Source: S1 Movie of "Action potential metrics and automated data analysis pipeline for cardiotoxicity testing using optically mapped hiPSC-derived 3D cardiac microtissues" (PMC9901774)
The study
The authors grow small 3D spheres of human iPSC-derived cardiomyocytes mixed with human cardiac fibroblasts in agarose microwells, record their action potentials optically, and build automated software to measure action potential shape for drug toxicity testing.

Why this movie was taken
It shows the fluorescence signal during electrical field stimulation (10 V/cm, from two parallel platinum electrodes). Microtissues are stained with the voltage-sensitive dye di-4-ANEPPS, which reports membrane potential. Left panel: colour-coded fluorescence image, with the time printed below; no colour scale is given. The set-up normally images a 4 x 4 array of microtissues in a 5 x 5 mm field (50 µm pixels); that this panel shows the whole field is likely but not stated. Right panel: signal against time (s), drawn up to the current frame; its units and source region are not labelled. The clip runs from 6.270 to 7.188 s, about 2 ms per distinct frame. Drug treatment and fibroblast percentage are not stated. No scale bar.

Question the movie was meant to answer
How does the voltage signal change over time and across the microtissues during field stimulation?

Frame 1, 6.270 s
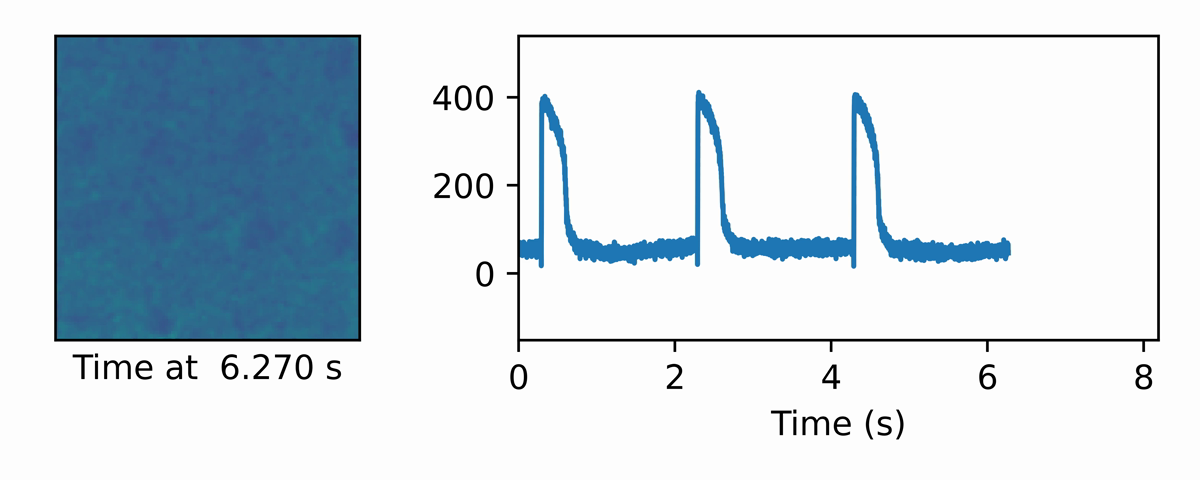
The microtissues are at rest between paced beats, with their cardiomyocytes polarised and probably only tens of milliseconds from the next stimulus. Each sphere combines human iPSC-derived cardiomyocytes, which fire action potentials, with cardiac fibroblasts, which do not fire but add matrix and can load the myocytes electrically. Di-4-ANEPPS in the membranes reports relative voltage, not absolute millivolts.

In cardiomyocytes generally, a field pulse depolarises part of each cell to threshold, sodium channels drive the upstroke, L-type calcium current holds the plateau, and potassium currents such as hERG repolarise the membrane. Gap junctions spread excitation within a sphere; separate spheres in agarose wells should each need the field to trigger them.

The trace records three similar action potentials, at about 0.3, 2.3 and 4.3 s, so capture has been regular at 0.5 Hz, with roughly 300 ms from upstroke to the steep late repolarisation. Between them the signal stays near 50 with no extra beats, so no spontaneous firing appears in the sampled region. The low, nearly uniform map agrees with rest: several spheres sit just below the agarose level, and one at the edge of the array has an outer margin slightly below the rest of its body. The test is whether they all fire together near 6.3 s, and how uniformly they recover.

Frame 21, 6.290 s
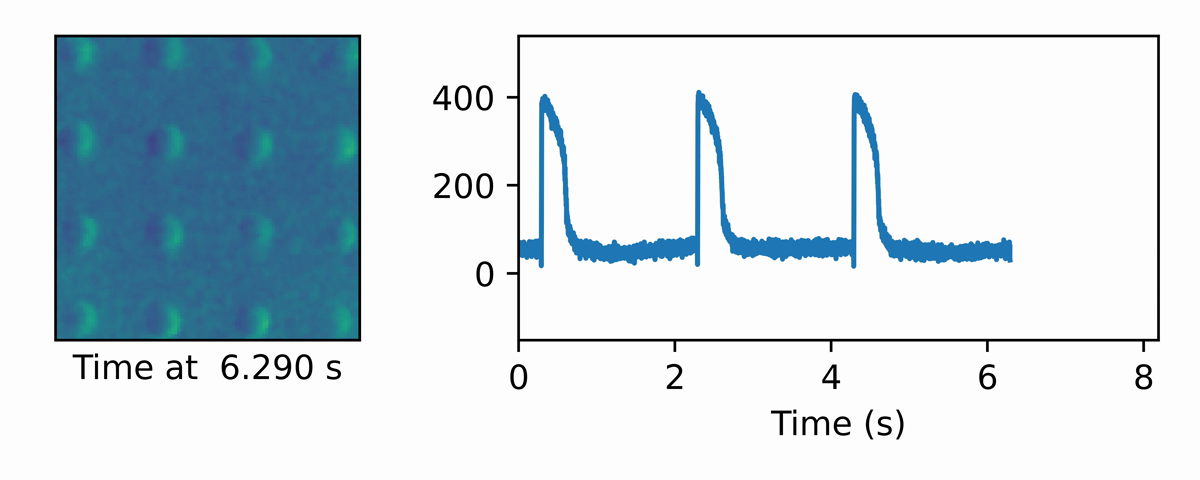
The stimulus has reached the microtissues, and each sphere is polarised in two opposite directions along the field. Di-4-ANEPPS still reported rest at 6.286 s. At 6.288 s the same half of every sphere in the 4 x 4 array is depolarised and the other half is hyperpolarised by about the same amount. In field-stimulated heart tissue, current makes the cathode-facing membrane positive and the anode-facing membrane negative, so the depolarised halves probably face the cathode. Contraction could also give paired bright and dark edges, but it normally follows the upstroke and would hardly align in all spheres within 4 ms.

By 6.290 s the balance has broken: the depolarised halves have grown roughly fourfold while the opposite halves have climbed back to about rest, leaving only their outer parts slightly below it. The field alone should keep the two sides roughly balanced, so sodium channels have probably begun to open on the cathode-facing side.

The polarisation spans whole spheres as a smooth gradient, which refines the earlier cell-by-cell picture: gap junctions probably let each sphere behave as one coupled unit. Uncoupled cells would polarise end to end and largely cancel within a pixel. The trace only dips to about 30, so no upstroke is drawn yet.

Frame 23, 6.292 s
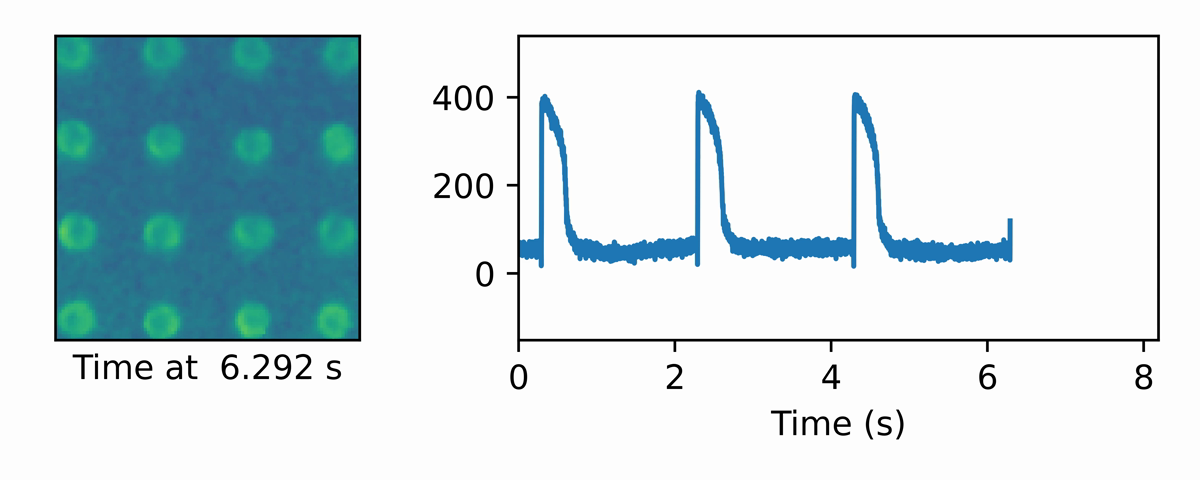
All the microtissues are now firing: in 2 ms the anode-facing halves have risen from about rest to match the cathode-facing halves, which have themselves climbed by about two-thirds. Sodium channels opening probably drive this rise.

Excitation therefore does have an order, though a brief one. The cathode-facing side leads the rest of each sphere by roughly 1.5 ms along the field, while across the field there is almost no difference, which argues against a general recording delay. If the panel spans 5 mm, each sphere is about 0.6 mm wide, so a wave crossing it in about 2 ms would move near 0.3 m/s, at the upper end of calcium-wave speeds reported in iPSC-derived cardiac tissue, about 0.1 to 0.34 m/s (PMC13349655). Yet the anode-facing half rises almost as one, and its outer part is not last. Current spreading through gap junctions, probably helped by the field pulse ending, may bring that half to threshold nearly together.

The trace reaches only 120, about a fifth of earlier beats' amplitude, when every sphere is already well up. It fits the map 2 ms earlier, so it is probably drawn one sample late. The agarose brightens slightly too; since it holds no excitable cells, this is probably scattered light, and the field still has to trigger each sphere separately.

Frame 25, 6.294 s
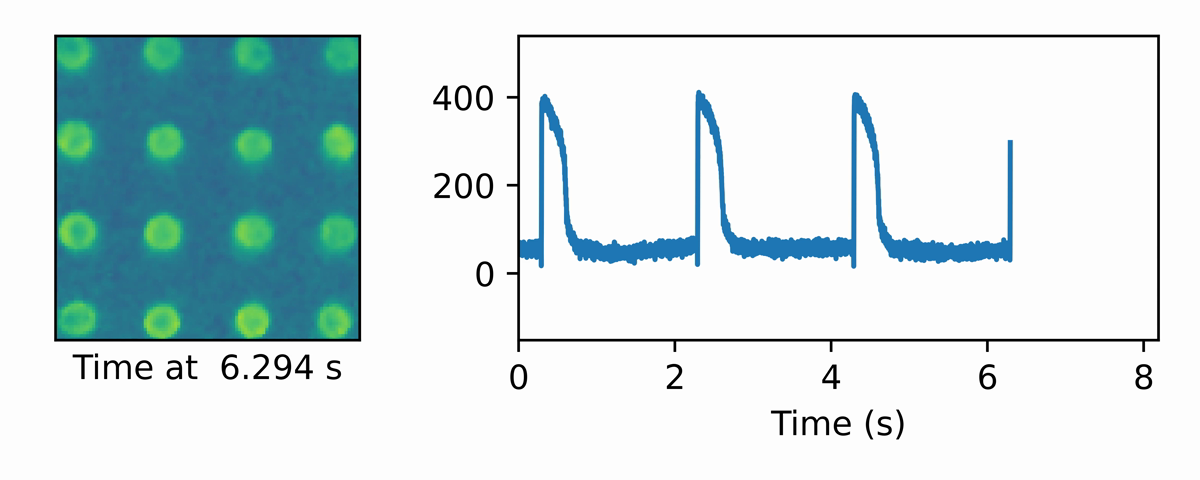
The cardiomyocytes are now finishing the steep part of the upstroke. Every sphere has depolarised further, but the step is smaller than the one before it, so the fastest rise probably fell between 6.290 and 6.292 s. That pattern fits regenerative sodium entry, which is strongest in mid-upstroke and weakens as the driving force falls and channels inactivate; L-type calcium current is generally too slow to supply most of it. The trace, apparently one sample behind the map, climbs from about 120 to 300, or from a fifth to 70% of earlier beats' amplitude. If a full beat spans about 100 mV, an assumption, the sampled cells depolarised at roughly 25 V/s. Microelectrodes record about 219 V/s in iPSC-derived engineered heart tissue (PMC5511281), so 2 ms sampling and averaging over many cells probably blunt the true maximum.

The two halves of each sphere are now level, so the cathode-facing lead has closed. The remaining differences are modest: the spheres along one edge row, and one or two others at the margins, are lower, and several rims exceed their centres. Those areas may be lagging, or may simply give less dye signal; the plateau should help separate these.

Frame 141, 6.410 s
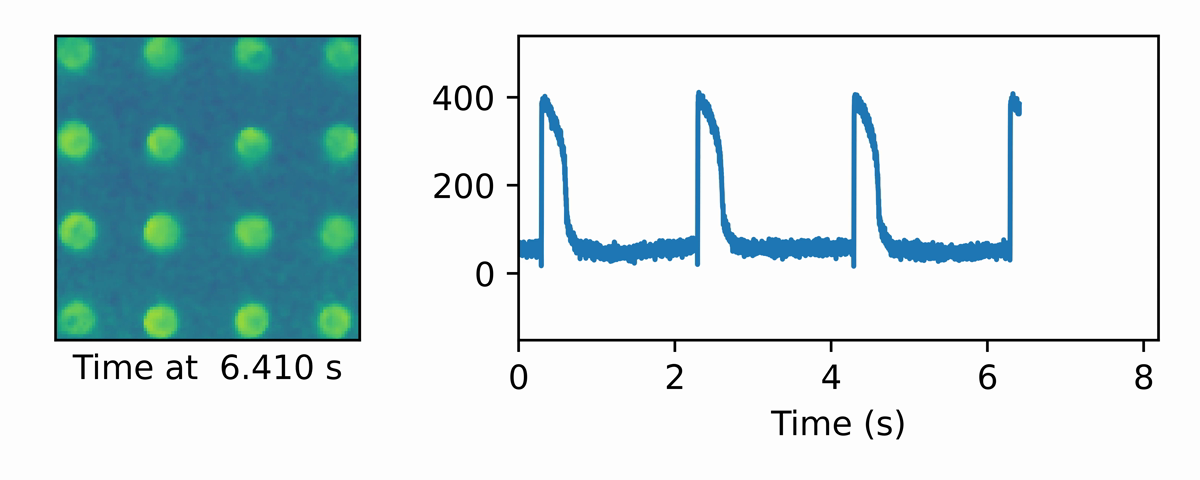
The cardiomyocytes have finished their upstroke and now hold the plateau, about 120 ms into the beat. The trace passes 375 by 6.296 s and 390 by 6.300 s, peaks just above 400 near 6.33 s, then eases to roughly 375, losing under a tenth of the beat's amplitude. The fast sodium current has probably inactivated, leaving L-type calcium entry nearly balanced by growing potassium current. The peak matches the earlier three beats, so capture at 0.5 Hz continues.

All visible spheres stay depolarised. The plateau shows that the low spheres were not lagging: at 6.294 s every sphere had already reached about 90 to 94% of its own plateau. They keep a lower level here, so weaker dye signal or less light from the edge of the field is likelier. Bright rims last tens of milliseconds, too long for simple activation delay, and fit uneven dye or optics as well. From about 6.35 s some spheres become brighter on one side, but not all on the same side, and one at the edge is already clearly lopsided by 6.410 s. That argues against renewed field polarisation; contraction, if not blocked, or uneven early repolarisation could explain it.

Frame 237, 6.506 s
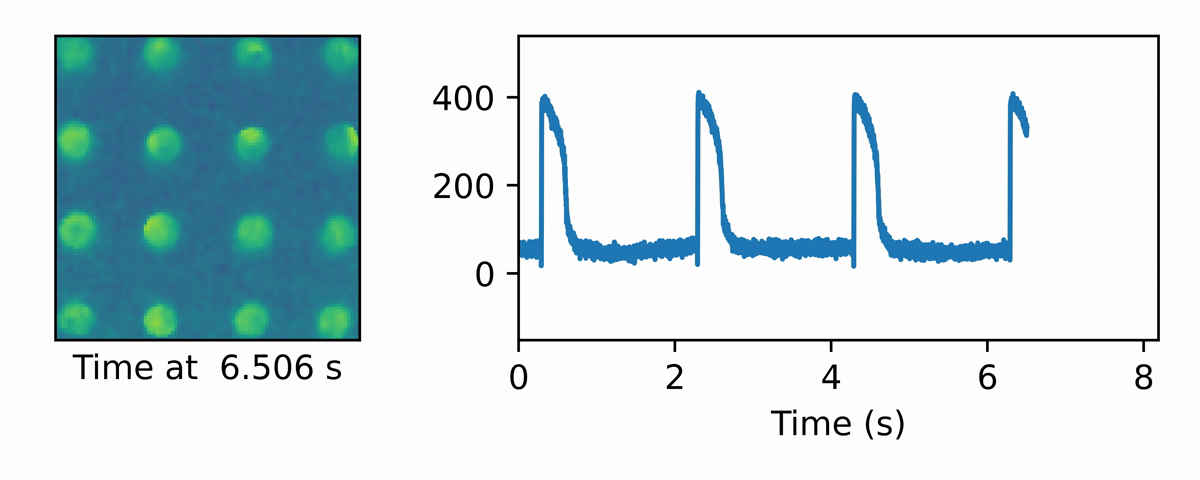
The cardiomyocytes are moving through the late plateau, about 215 ms after the upstroke, and repolarising slowly. The trace falls from about 375 to 320 over 96 ms, so roughly a quarter of the beat's amplitude has been lost since the peak. This gradual decline, similar to the earlier beats, fits L-type calcium current waning while potassium currents, probably including hERG, slowly gain. The steep final repolarisation has not begun.

Most spheres dim together, but several become more lopsided. One keeps a bright cap on one side, and the edge sphere that already leaned at 6.410 s now has an outer margin more than three times as bright as its body. These bright parts hold or slightly brighten while the trace falls, and they face different ways. Uneven repolarisation alone would not brighten a region, and gap junctions should limit such steep voltage differences. Contraction shifting stained tissue across pixels is therefore the likelier cause, and its timing fits: in contracting hearts, motion distorts the repolarisation phase of optical action potentials but largely spares the upstroke (PMC10952556). Local plateau shape is then less reliable than the onset.

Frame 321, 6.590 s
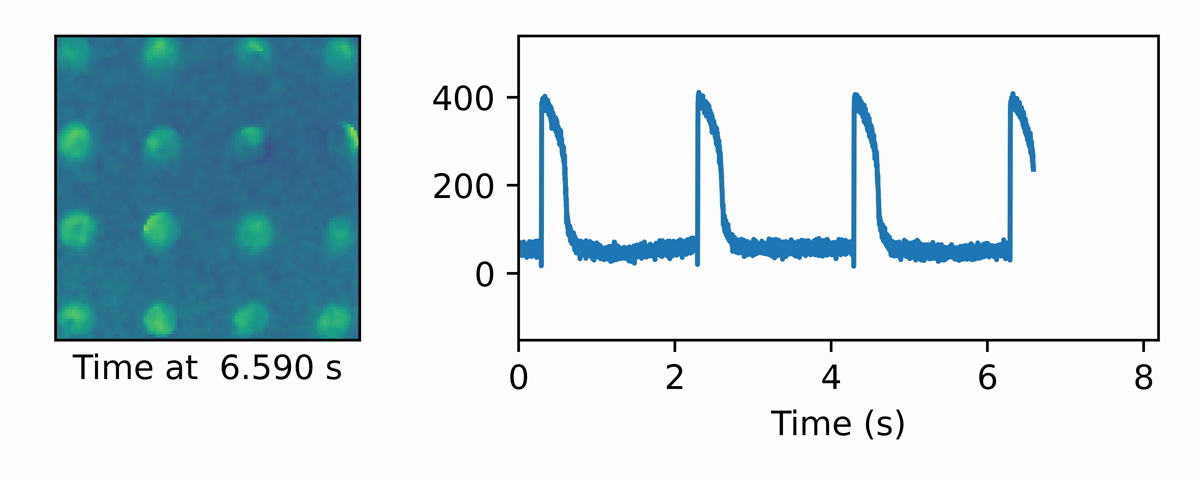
The cardiomyocytes are leaving the plateau and entering final repolarisation, about 300 ms after the upstroke. The trace falls from about 320 to 240, close to half-repolarised. Its decline steepens from roughly 1 unit per ms to about 2 in the last 14 ms, matching the bend in earlier beats. L-type calcium channels are probably closing while hERG channels recover from inactivation and pass more outward current as voltage falls, with IK1 likely adding later if these immature cells express enough.

The spheres no longer recover in step. Two neighbours, one interior and one at the edge, are down to about a quarter to 30% of their plateau, while the other fourteen keep about 40 to 65%. Separate wells prevent electrical coupling from synchronising them, so action potential durations may differ. But the two early spheres are also among the most lopsided: each keeps a bright cap while its opposite part falls to or below the agarose level, which drags its average down. Such paired errors favour displaced tissue over true hyperpolarisation, strengthening the contraction explanation and weakening the case that these two have truly short action potentials. Among the rest, a modest spread remains, with the spheres along the array edge farthest from these two slightly later.

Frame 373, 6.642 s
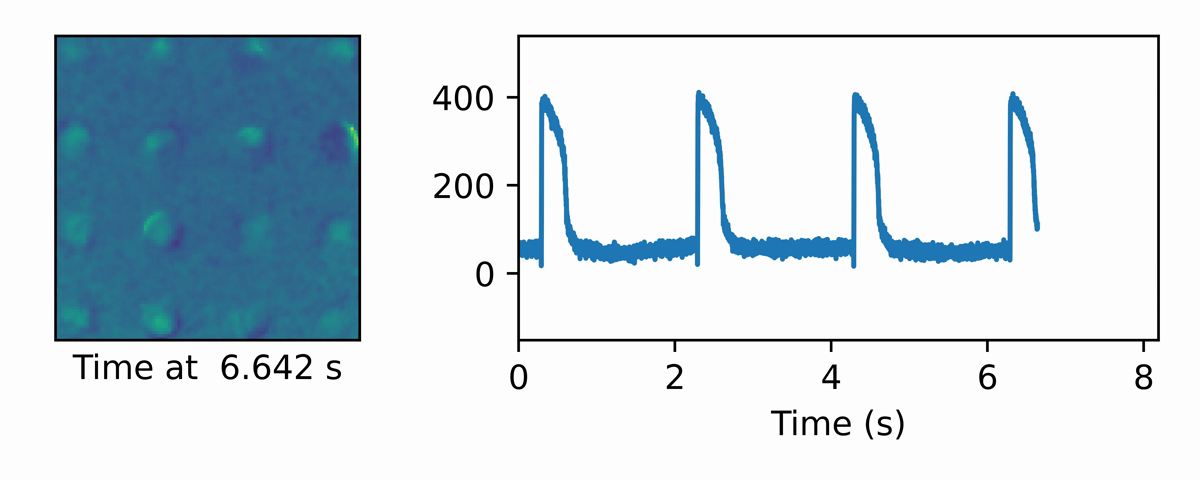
The cardiomyocytes have passed through their fastest repolarisation and are settling towards rest, about 350 ms after the upstroke. The trace falls from about 240 to 120 by 6.622 s, roughly 4 units per ms, then slows to under 1 unit per ms and reaches 100, some 85% repolarised. hERG current, with calcium entry largely shut off, probably drives the steep phase. Outward current then shrinks as voltage nears the potassium equilibrium potential, and weak IK1, common in immature iPSC-derived cells, could prolong the tail, as could averaging or motion. Earlier beats show the same tail.

The later spheres have now nearly caught up, so much of the mismatch at 6.590 s lasted only tens of milliseconds. Several spheres keep a bright cap opposite a margin darker than the agarose, most strongly at one edge, with the pairs facing different ways. These outlasting pairs fit tissue still contracted while its membranes recover, since relaxation normally lags repolarisation. In iPSC-derived cardiomyocyte sheets stained with this dye, contraction leaves an artefact after each repolarisation unless blebbistatin is added (PMC10487143). The pairs should fade later if so.

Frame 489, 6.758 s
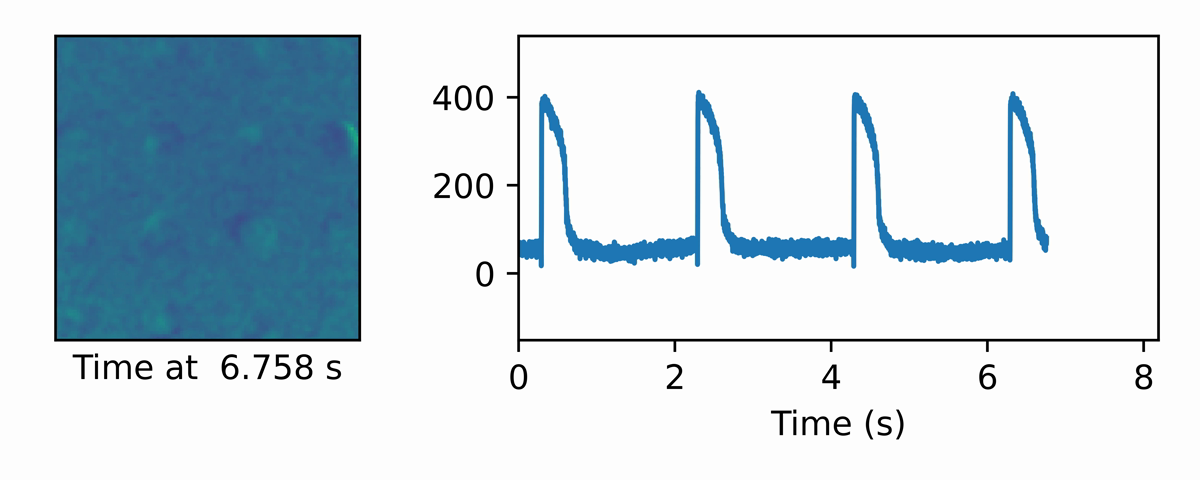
The cardiomyocytes are nearly back at rest, about 465 ms after the upstroke. The trace eases from about 100 to 65, close to the diastolic level near 50, averaging about 0.3 units per ms. This slow approach fits outward potassium current shrinking as its driving force falls, although relaxing tissue may also shape the tail. No second rise appears in the trace, so it gives no sign of an afterdepolarisation.

Most spheres fade into the agarose level, and their bright caps and dark margins weaken together, as predicted if contracted tissue is relaxing back into place. The strong pair at one edge also fades but persists, so that sphere probably relaxes later or has not fully returned.

One interior sphere behaves differently. A dark margin that was already forming on one side as it repolarised stays about equally dark, its centre keeps fading, and its opposite flank brightens slightly, so the bright disc appears to slide away from the dark margin. Late local depolarisation would brighten the body without darkening one side, so movement is likelier, perhaps recoil or shifting in its well during relaxation.

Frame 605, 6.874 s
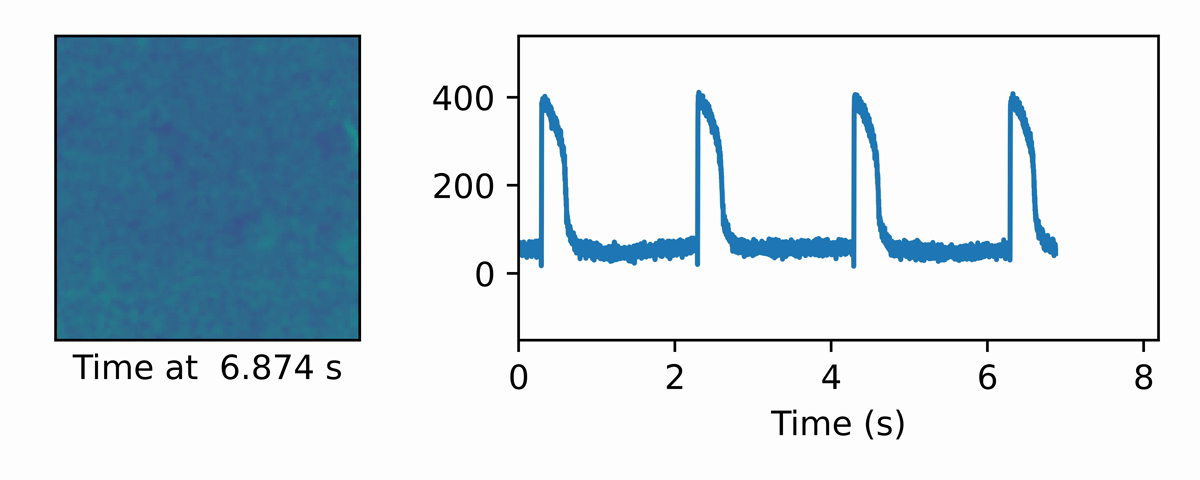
The cardiomyocytes have returned to diastolic rest, about 580 ms after the upstroke. The trace settles from about 65 into the noise band near 50 by roughly 6.82 s and stays there, as after earlier beats, with no late rise to suggest an afterdepolarisation in the sampled region. Sodium channels have probably recovered from inactivation by now, leaving the cells excitable well before the next stimulus, expected near 8.3 s if 0.5 Hz pacing continues.

What remains is probably mechanical. The interior sphere's bright body and dark margin fade together to a faint trace, and the edge sphere's stronger pair weakens but is still visible. This joint fading favours tissue easing back into place over late depolarisation. Relaxation depends on calcium being pumped into the sarcoplasmic reticulum and extruded by sodium-calcium exchange, which is often slow in immature iPSC-derived cells. The edge sphere may simply relax last, or it may have shifted in its well.

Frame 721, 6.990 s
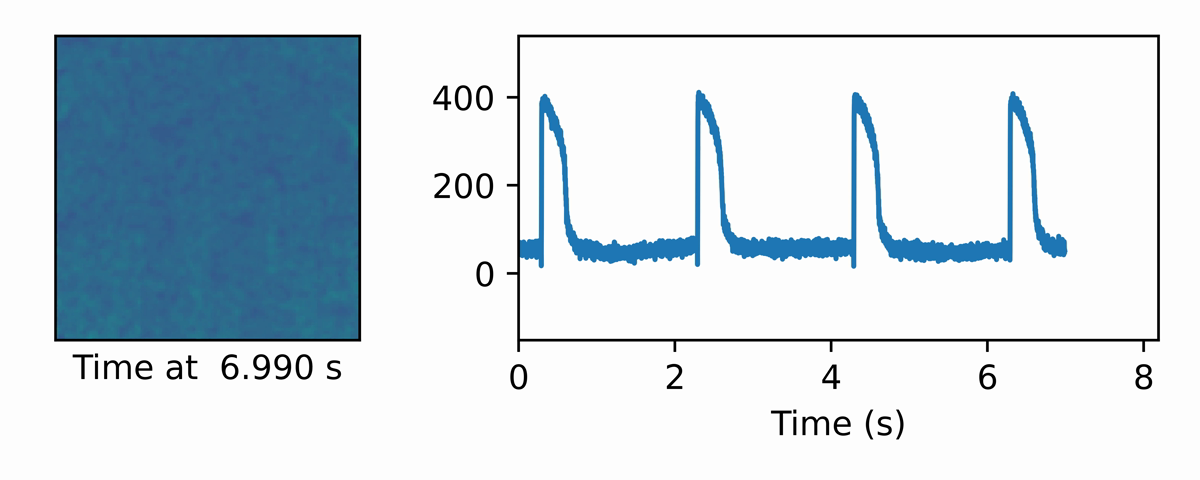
The cardiomyocytes stay at diastolic rest, about 700 ms after the upstroke, and most mechanical traces of the beat are gone. The signal holds near 50 to 60, within the noise and slow drift seen between earlier beats, so there is still no sign of an afterdepolarisation or spontaneous beat in the sampled region. Outward potassium current probably balances the small inward leak and keeps the membranes polarised.

The interior sphere's bright and dark pair sinks to the limit of visibility by about 6.914 s, and only a faint remnant survives when neighbouring frames are considered together. The edge sphere's bright margin and darker body weaken more slowly, leaving a thin rim that keeps about a third of its 6.642 s excess. This gradual fading favours slow relaxation over a lasting shift in its well. If displacement causes the pair, the edge sphere's tissue is still returning about 370 ms after steep repolarisation ends. Slow calcium removal or the sphere's own viscoelastic recoil could explain this, but the voltage dye cannot separate them.

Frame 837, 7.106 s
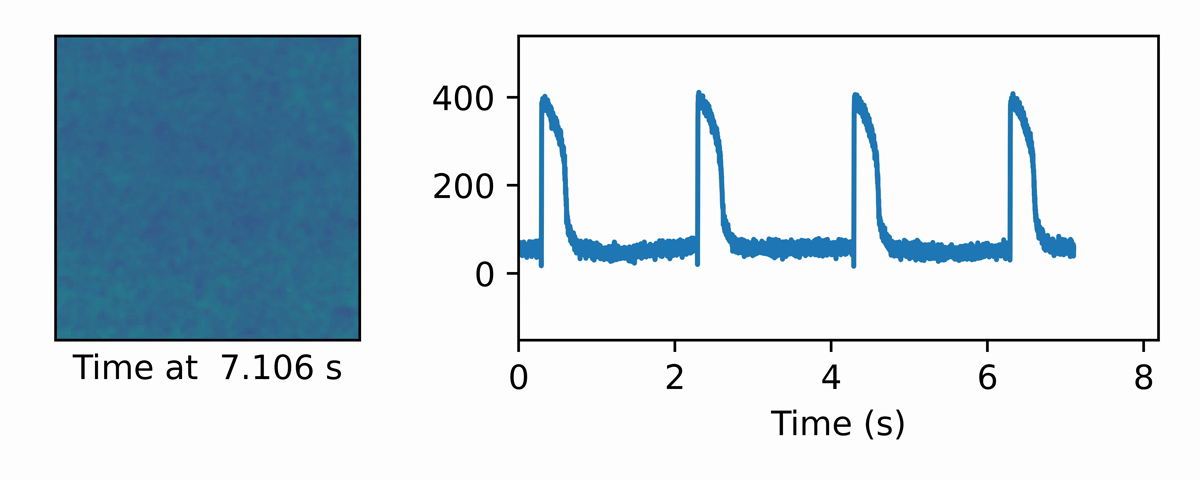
The microtissues remain in electrical diastole, about 815 ms after the upstroke. The trace stays between about 40 and 75, within the noise of earlier rest periods, so the sampled cells show no spontaneous beat or afterdepolarisation.

Most spheres also look mechanically at rest, but the edge sphere has not quite finished. Its rim becomes hard to pick out in single frames, yet averaged over neighbouring frames it still stands above the agarose by roughly half to two-thirds of its excess at 6.990 s, while the darker body has almost levelled with the agarose. The continuing decline supports slow return of tissue over a permanent shift in its well. At 6.270 s, nearly 2 s after the previous stimulus, this margin sat slightly below the agarose instead, so the sphere probably does recover between beats, but later than this. Its return has now taken nearly 500 ms since steep repolarisation ended. If pacing stays at 0.5 Hz, more than a second remains before the next stimulus.

The nearly uniform map shows that the spheres are back near their own baselines, not that they share the same absolute resting potential.

